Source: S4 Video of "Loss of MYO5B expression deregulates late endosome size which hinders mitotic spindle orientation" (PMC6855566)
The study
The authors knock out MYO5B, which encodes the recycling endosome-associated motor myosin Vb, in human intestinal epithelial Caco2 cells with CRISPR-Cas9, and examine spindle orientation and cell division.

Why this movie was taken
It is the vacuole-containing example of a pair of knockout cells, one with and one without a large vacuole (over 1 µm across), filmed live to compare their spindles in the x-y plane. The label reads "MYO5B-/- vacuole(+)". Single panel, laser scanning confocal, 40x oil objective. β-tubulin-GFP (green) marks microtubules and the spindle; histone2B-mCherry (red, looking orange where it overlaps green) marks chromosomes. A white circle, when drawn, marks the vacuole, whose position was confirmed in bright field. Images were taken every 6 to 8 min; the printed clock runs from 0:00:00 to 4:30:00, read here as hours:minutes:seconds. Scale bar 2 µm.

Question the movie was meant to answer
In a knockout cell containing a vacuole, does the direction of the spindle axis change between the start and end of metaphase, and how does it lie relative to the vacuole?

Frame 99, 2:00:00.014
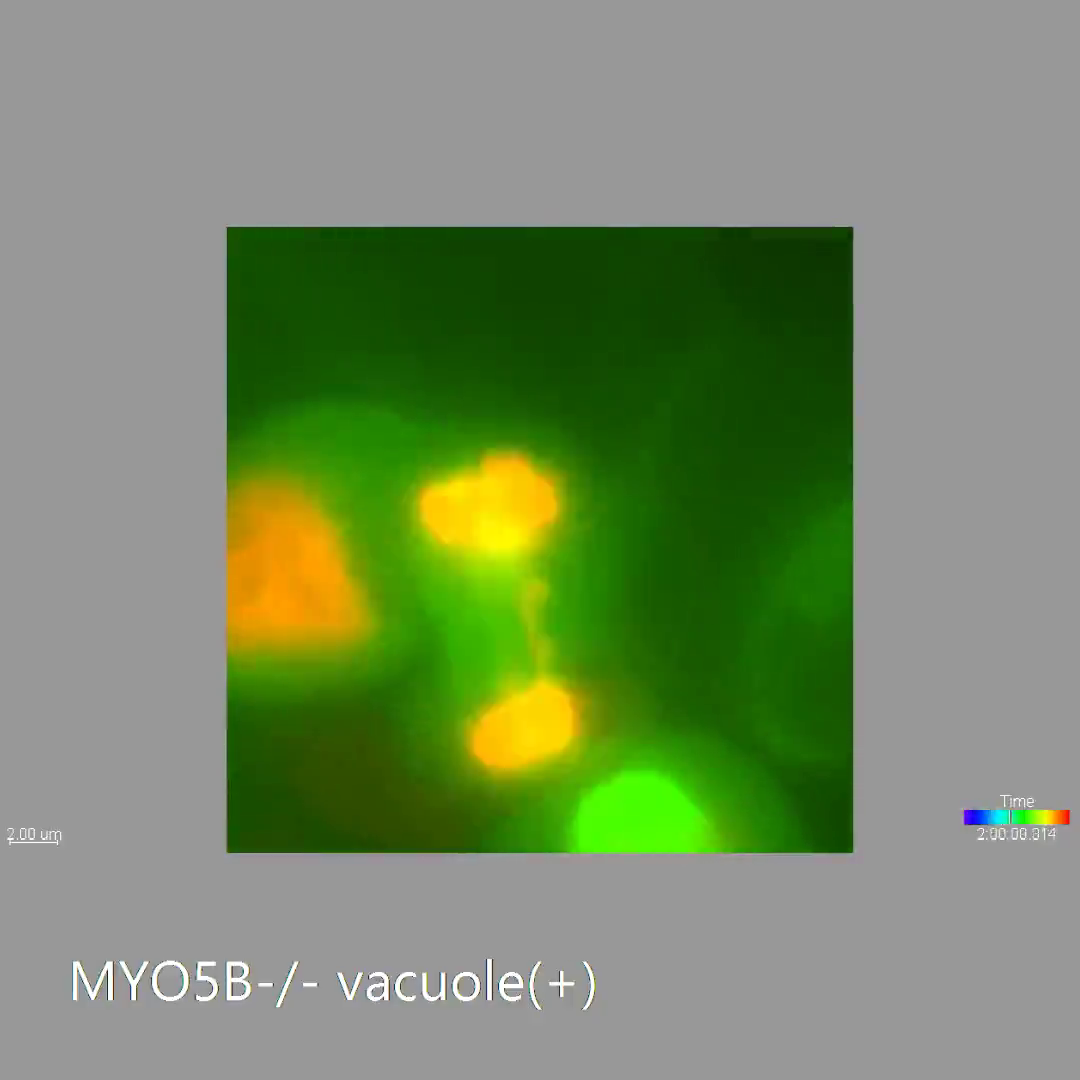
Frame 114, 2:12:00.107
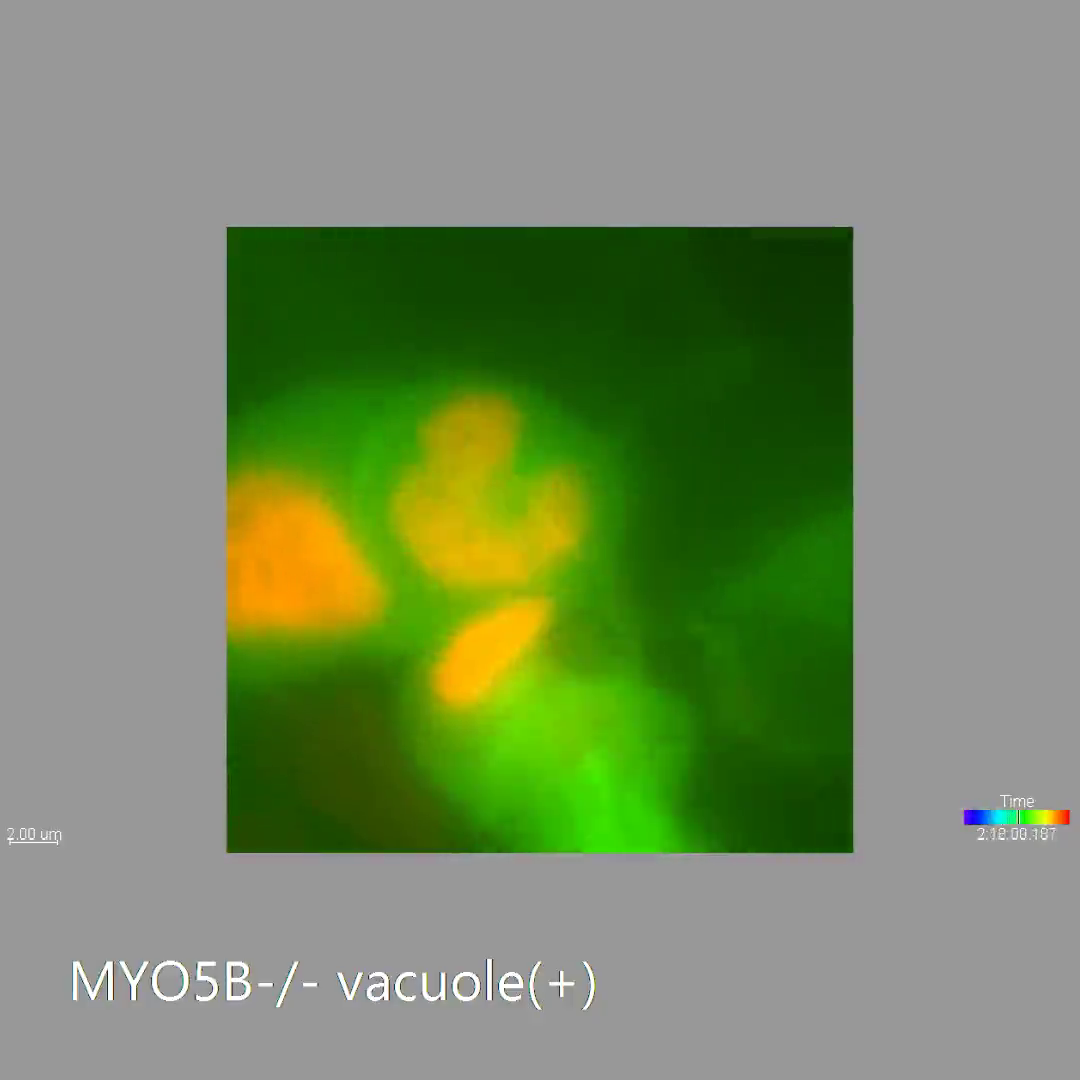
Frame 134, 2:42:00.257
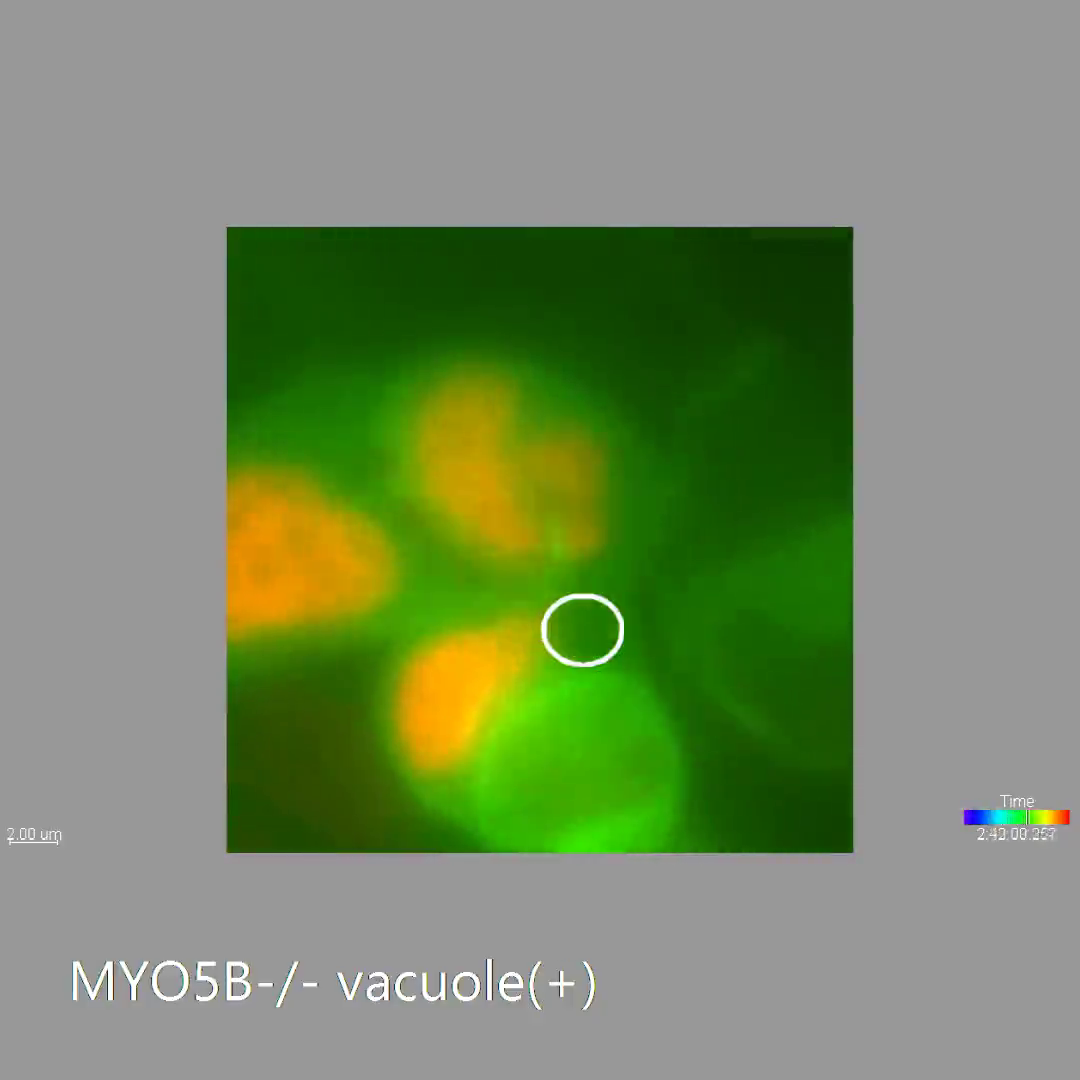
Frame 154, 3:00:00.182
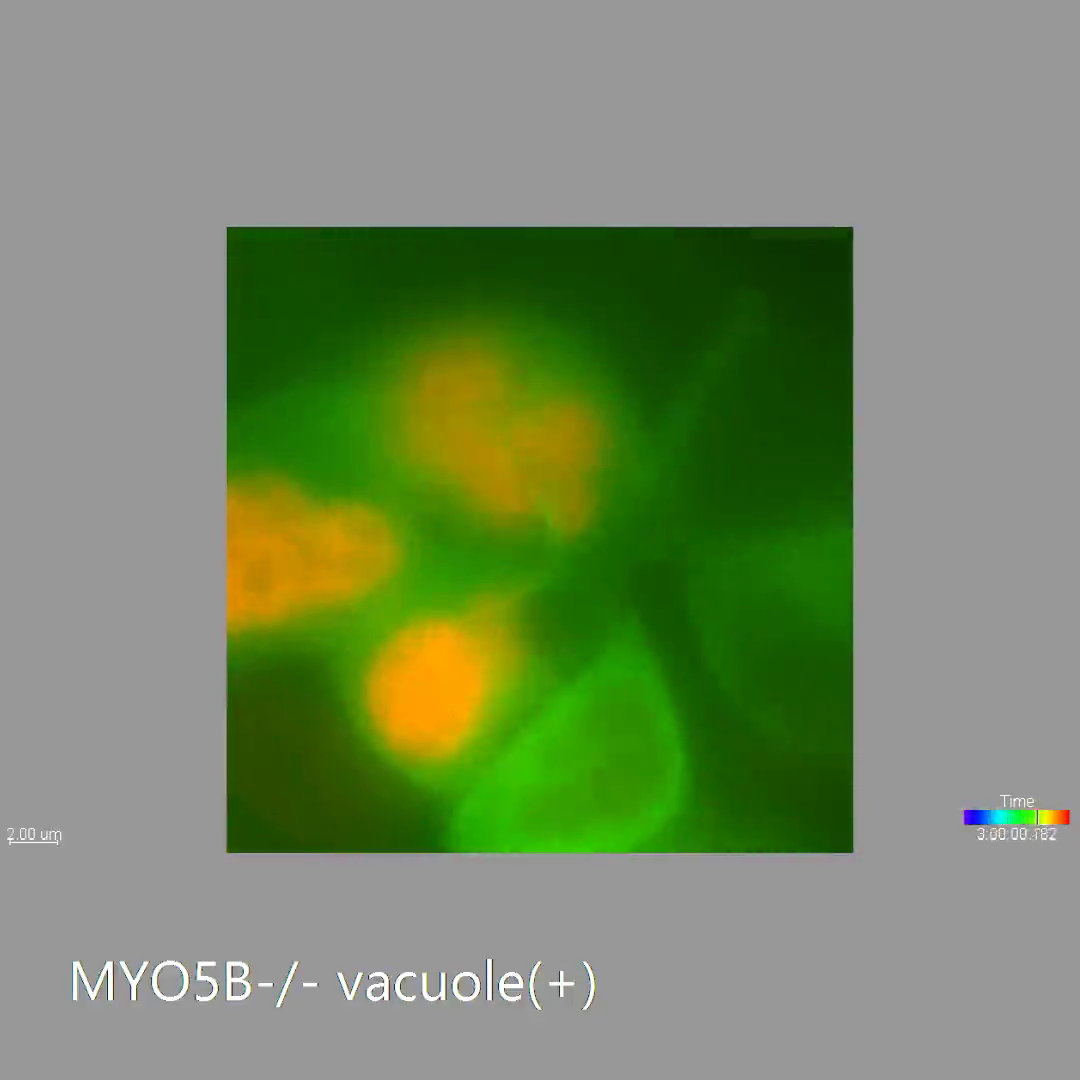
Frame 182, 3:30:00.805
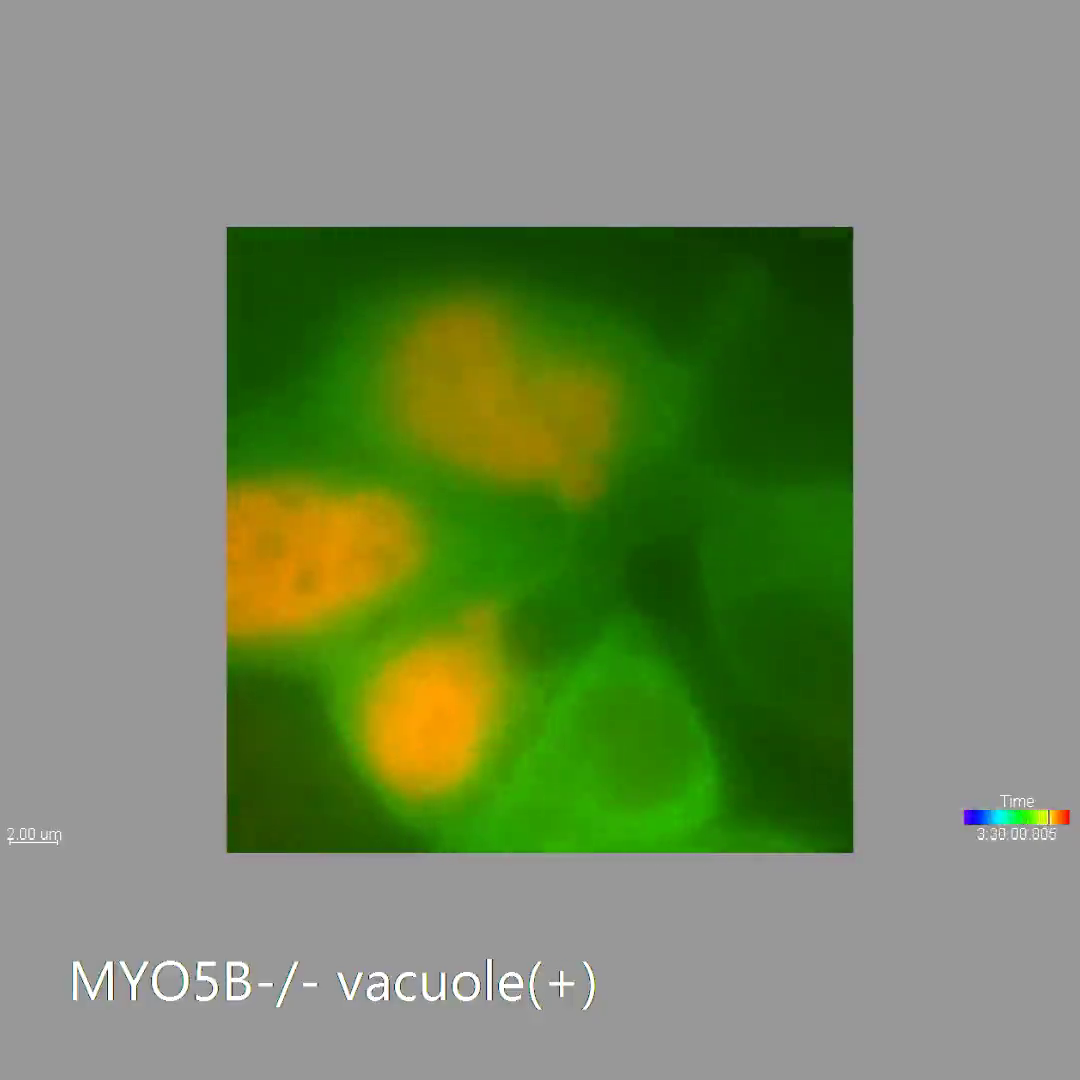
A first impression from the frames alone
Anaphase histone strand probably ends as a stretched bridge and a micronucleus. Seen: a thin, beaded histone2B strand, offset to one side of the midzone, joins the separating masses at 2:00. Later a tubulin thread, with barely detectable histone signal, runs between the two nuclei. After the thread fades (about frame 186), a round histone2B body becomes distinct beside the larger nucleus and is still there at the end. Known: chromatin bridges and lagging chromosomes can produce micronuclei in other cells. Inference: one segregation error may be followed for about 2.5 h through to its nuclear outcome. The background concerns only spindle axis and does not predict this. The strand is not tracked without a break, and Caco2 cells are chromosomally unstable, so myosin Vb loss cannot be held responsible.

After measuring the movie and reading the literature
Chromosome bridge followed by a micronucleus-like bud
In one dividing intestinal cell lacking myosin Vb, a strand of chromosome material stretched between the two separating sets, and a small round bud was later seen on one daughter nucleus where a thread met it; whether the strand became the bud could not be tested.

What could not be tested comes first. With one image every 6 minutes in one plane, this movie cannot show that the anaphase strand, the later thread and the final body are the same chromatin, nor that the body is detached, nor why any of it happened. The case is 1 of 1 division here and 0 of 4 other movies that reach anaphase, one of which is cut by the frame edge.

What is seen is sound. At 2:00 a beaded histone strand about 4.8 um long joins the two chromosome masses, at 139-173 against 63-90 beside it. It appears in one image; at 2:06 it is not resolved. The paper prints the same image in Fig 4A.

After 45-50 minutes in which the nuclei lie too close to follow, a curved tubulin thread runs from a beak on the smaller nucleus to a lobe on the larger. Its red/green ratio is about 0.5 in three images, against 0.03-0.06 in a neighbour's tubulin at those frames. Against that, it shows no red excess at frames 154 and 159 and little at 164, and S3, which has no strand, gave a high but unreliable ratio. Histone without DNA on intercellular bridges is also known. Chromatin in the thread is therefore only possible.

The round body is real and lasts to 4:30. It is already a lobe at the thread's end by about frame 154, before the thread fades; a darker trough then sets it off, mainly from frame 184, without proof of separation. My neck measure failed. It is best called a bud, possibly a micronucleus. The smaller daughter keeps its beak.

My reading is that one segregation error left protrusions on both nuclei and one rounded into a bud (about 0.6), inferred from position. The main rival is a bud from an already lobed nucleus (about 0.25). The dim body fits a bridge origin poorly, since bridge-derived micronuclei in HeLa are usually condensed.

The source paper already counts this class of error: about 5% in wild type and 12% in knockout, 5% without and 20% with vacuoles (S5 Fig). It does not, in what I examined, follow one bridge to its outcome. HeLa time-lapse has done so, with bridges leaving buds and micronuclei, while a later study found that micronuclei do not follow immediately on bridge breakage. What is left as new is one probable example in another cell type.

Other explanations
1. Nuclear bud from an already lobed nucleus, unrelated to the strand (about 0.25). For: the larger nucleus is strongly lobed from 109, the body starts as one of its lobes, and buds without a bridge are common. Against: it sits at the thread end and the sister has a facing beak.

2. Lagging chromatid or fragment forming a micronucleus beside a normal midbody (about 0.1). For: the bead near the upper mass and the dim body. Against: the strand spans both masses at 2:00.

3. The late thread is an ordinary tubulin cytokinesis bridge, its red signal being bleed-through or DNA-free H2B (about 0.4 for the thread alone; compatible with the others). For: S1 and S2 have tubulin bridges with weak red and no anaphase strand, red/green 0.08-0.18 in S1 frames 135-153 and 0.10-0.18 in S2 frames 134-174; S3, also without a strand, gave 0.19-1.56 on a weak, contaminated green ridge; DNA-free H2B is reported at intercellular bridges. Against: about 0.5 here at 169-179, though gains differ between movies.

4. Focus or compression artefact (under 0.05): the strand is well above background and printed in Fig 4A; the body lasts about 15 distinct images.

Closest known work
Nearest: PMC2851613 (opened). HeLa H2B-GFP time-lapse under hydroxyurea: micronuclei from bridges (78/212) or lagging chromatids (134/212); part of a bridge may remain as a nuclear bud (99/344 of buds); buds can detach into micronuclei, rarely. Same sequence; differs in cell type and cause. Left as new: only one probable example in a MYO5B knockout Caco2 cell.

PMC7347108 (opened, passages): bridges last hours into interphase (median about 10 h) and micronucleation is not an immediate consequence of breakage, which counts against a same-interphase micronucleus here.

PMC6912571 (opened, passages): DNA-free H2B at the intercellular bridge; rival for the thread's red signal.

PMC6855566 (source): same error classes already counted in these cells.

PMC8505897 (not opened; abstract only): bridges may break in mitosis or last into interphase.

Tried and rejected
A connected-threshold neck measure failed because the tracked point sat on the nuclear flank; a directed dip search replaced it and shows a trough, not full separation. A coarse red-on-green regression in the neighbour cell (slopes 0.15-0.43) was confounded by haze and replaced by fine-scale contrast. S2 picks after about frame 184 wandered off the bridge (0.21-0.33) and S3 picks were weak and contaminated (0.19-1.56); they are reported but cannot decide. The first reader's onset of about frame 186 was rejected: the lobe is visible from about 154.

